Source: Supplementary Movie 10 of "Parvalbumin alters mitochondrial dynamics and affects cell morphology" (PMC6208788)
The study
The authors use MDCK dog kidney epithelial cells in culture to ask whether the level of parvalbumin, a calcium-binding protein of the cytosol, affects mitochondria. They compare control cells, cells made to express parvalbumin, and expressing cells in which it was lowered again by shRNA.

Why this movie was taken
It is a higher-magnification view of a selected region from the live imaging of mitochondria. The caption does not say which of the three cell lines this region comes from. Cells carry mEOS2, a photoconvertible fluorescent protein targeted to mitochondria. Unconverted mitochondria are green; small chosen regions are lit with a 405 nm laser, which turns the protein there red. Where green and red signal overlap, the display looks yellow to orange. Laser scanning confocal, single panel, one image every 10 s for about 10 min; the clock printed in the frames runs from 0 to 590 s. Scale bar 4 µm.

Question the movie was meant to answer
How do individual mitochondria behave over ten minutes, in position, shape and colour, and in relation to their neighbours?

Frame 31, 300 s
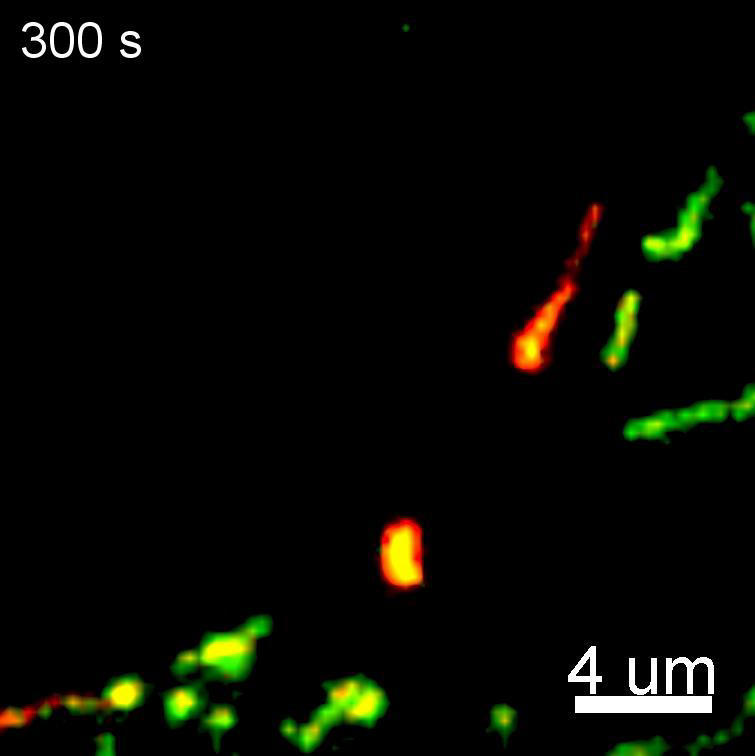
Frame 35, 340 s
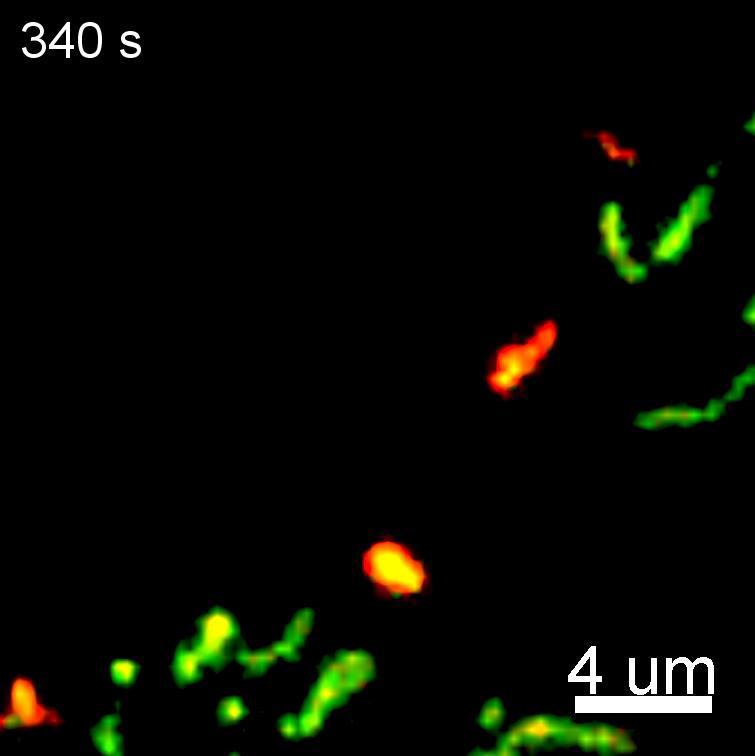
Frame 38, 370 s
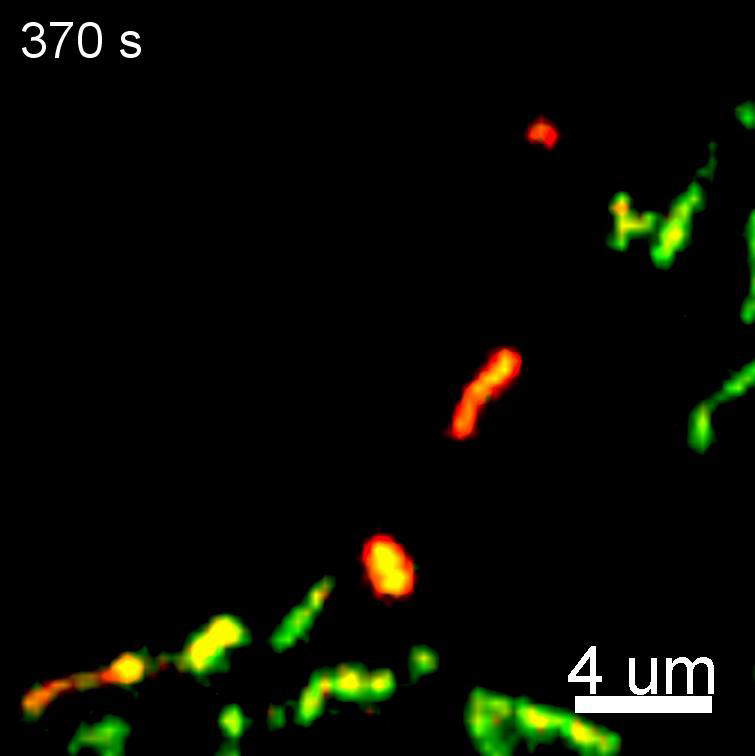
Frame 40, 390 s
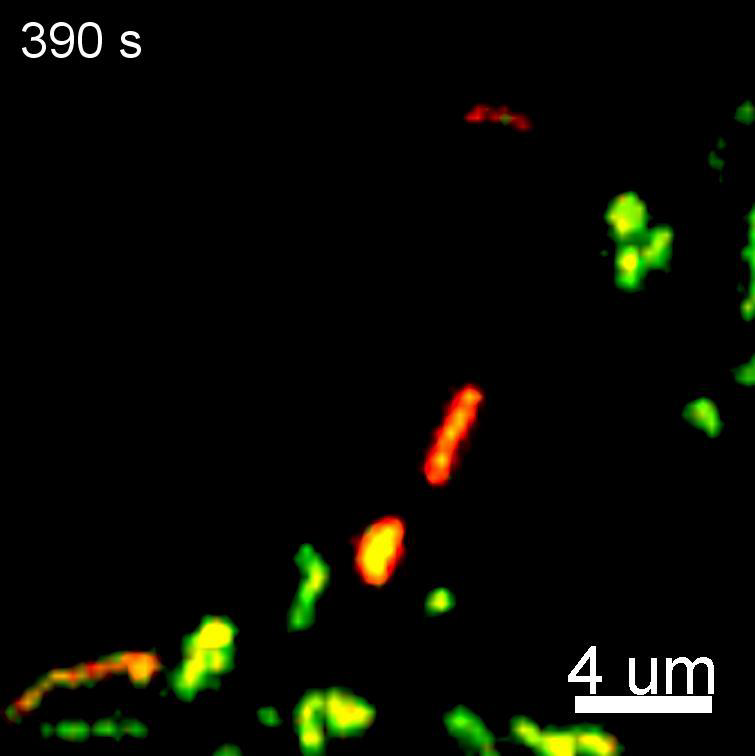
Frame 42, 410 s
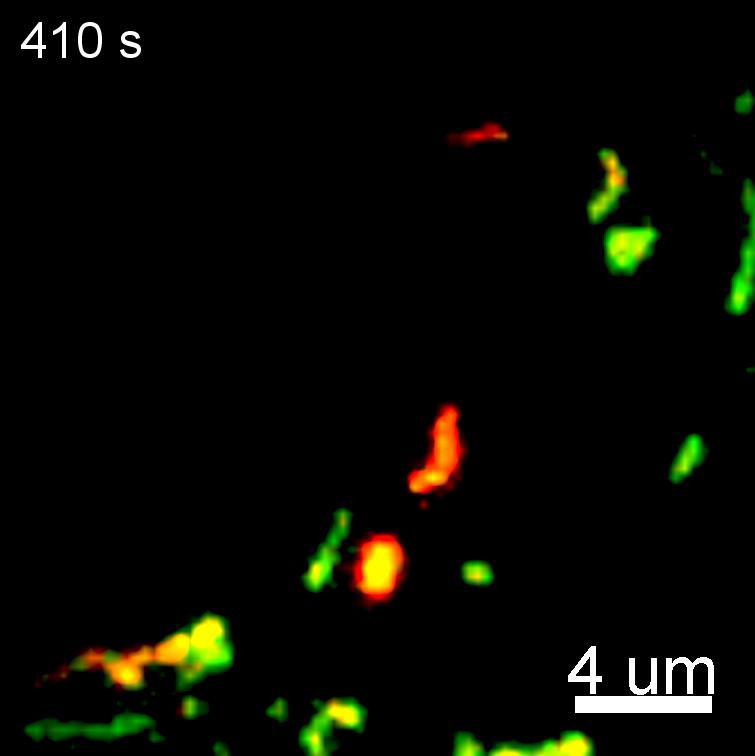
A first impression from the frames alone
Two mitochondria draw out the same thin, kinked leading tubule at nearly the same place, about 280 s apart. Seen: at 280-300 s the slender converted mitochondrion arrives as a thick rod and sends out a thin, more steeply angled tubule, and it divides at that link by 310 s. At 580-590 s the joined mitochondrion arrives at almost the same spot. Its thin tubule starts within roughly half a micrometre of the earlier one (my estimate from the sheets), bends the same way, and forms a neck and a tip bead at 590 s. Established: kinesin can pull thin tubules from mitochondria, and ER contacts mark division sites. Inference: a fixed landmark may set where matrix is held back and a tubule pulled out. It could be a microtubule junction, a change of track, an ER crossing or an obstacle. The notes treated these as separate events. The movie stops just when a second division there could be tested.

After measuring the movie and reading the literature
One mitochondrion twice grows a similar thin tip
In one cell, a red-marked mitochondrion stretched a thin, bent tip, split, pulled back, joined a green neighbour and five minutes later stretched a similar tip at nearly the same place on screen, but the cell had shifted by about a micrometre meanwhile, so two events do not show that the place itself mattered.

First, the limits. The landmark idea needs substrate registration, further arrivals and labelled tracks. None could be had, and registration to the cell came out mostly against it. The claim I keep is narrow: in 1 cell, one mitochondrial lineage drew out a thin bent tip twice at nearly the same displayed place, and 1 of those 2 tips is seen to divide off.

In a thin lobe of a shPV/PV cell, a slender converted mitochondrion runs outward as a thick rod. At 280-300 s it sends out a thin tip, steeper than the body; by 310 s the tip has come off and it stays separate. The proximal daughter retreats, meets a green mitochondrion at 430-490 s, turns orange and lengthens. It runs out again and draws a second thin tip at 580-590 s. So the second mitochondrion is the first one's daughter after fusion.

The match is measurable: bases 0.29-0.75 um apart, tubules at 69 and 63-68 degrees, lateral distance 0.28-0.51 um. Both arrivals of the lineage (2 of 2) drew a tubule there, which favours a landmark.

Several measurements do not. The movie is not motion-corrected: the whole cell shifts about 1 um up and 0.5 um left between events, and correcting for it puts the bases about 1-2 um apart, across the reader's refutation line. Regions disagree about local shift, so a substrate-fixed landmark is not excluded. In the first event the thick rod had already passed the later base before it thinned, and the base moves by 0.3-0.4 um within each event. A third thin tip, at 200 s, lies 5 um away, and necks form at other places. Two of three events within 0.5 um is a 30% result under a crude uniform null, chosen after seeing it. The second tubule's thinness is partly a colour effect. The zoom's last frame is the last wide frame, so a second division is untestable.

Another converted rod in the same cell repeatedly necks and rejoins a fragment at one end, but the fragment never leaves.

Fig. 5I shows the first event as fission and Fig. 5G the later fusion, without linking them in space. The nearest paper opened, PMC10998583, describes thin tubules pulled out and broken off; PMC7478960 describes motor-driven tubulation. Only the positional near-match is left as new, and it is unproven.

My reading, with mechanism inferred: ordinary tip-pulling by one lineage reusing a bent route. Many arrivals, labelled microtubules and ER, and a substrate fiducial would decide it.

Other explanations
1. Fixed landmark (microtubule junction, track change, ER crossing or obstacle): about 15%. For: 2 of 2 arrivals, bases 0.29-0.75 um apart, same bend; a substrate-fixed landmark could stay put while the cell body moves. Against: whole-cell registration separates the bases by about 1-2 um; the base moves within each event; the thick rod passed it first; only one lineage; no label.
2. Intrinsic property of this mitochondrion (a weak place near its distal end): about 10%. For: same lineage; another rod in the cell repeatedly necks at one end. Against: fission and fusion remodelled it in between; the base lies about 2.1-2.2 um from the proximal end in the first event and 3.2-3.4 um in the second.
3. Focus or display threshold makes a tip look thin: about 5%. For: background clipped to black, compressed and upsampled movie, single plane, patchy red and green in the second tubule. Against: seen in successive frames in zoom and wide files, and the first ends in a separate fragment that moves away.
4. Repeated or spliced frames: rejected; no near-duplicates and neighbours differ between events (a check overlay).

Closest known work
Nearest, PMC10998583 (opened): tail-autotomy fission. A thin tubule is pulled from a mitochondrial body and retracts or breaks at the junction or within the tubule; 19.5% of tubulations end in fission; few occur after nocodazole; ER tubules and DRP1/MFF are involved. Same: thin tip, then division, as in the first event. Differs: other cell lines, mechanism tested, no repeated cell location in the passages read. What is left as new is only the positional near-match of two events in one lineage, which is unproven.
PMC7478960 (opened): KIF5B-driven dynamic tubulation along microtubules, often at ER contacts. Same tubule behaviour; no recurrence at one location in the passages read.
PMC6013701 (opened): rod mitochondria moving along labelled microtubules, most keeping their size on anterograde runs. No thin leading tubules in the passages read.
PMC9725753 (abstract only): fission and fusion machinery at shared ER-mitochondria nodes.
PMC4565121 (abstract only): model in which microtubule crossings shape the network.

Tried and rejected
Tests the landmark claim needs: (1) registration to the substrate: attempted, no static fiducial found; registration to the cell came out against it in most estimates. (2) More arrivals at the spot: none. (3) A later frame to test a second division: none, the wide movie ends on the same image. (4) Labelled microtubules, ER or Drp1: not in the data. (5) Comparison with thinning elsewhere: run, thinning is also found elsewhere, against.
Discarded: nucleus-hole centroid as a drift measure (it picked up background). Block drift recovered a synthetic shift (5,-3) but real blocks disagreed, so local drift stays a range. The midline failed on f29; a check recovered the rod but not the faint tip, which was seen by eye. The thinness rule returned no object in f6-8, 18-20 and 45-47, so the count of thin segments is a minimum. Searches on fission hotspots and microtubule crossings found no report of this recurrence.

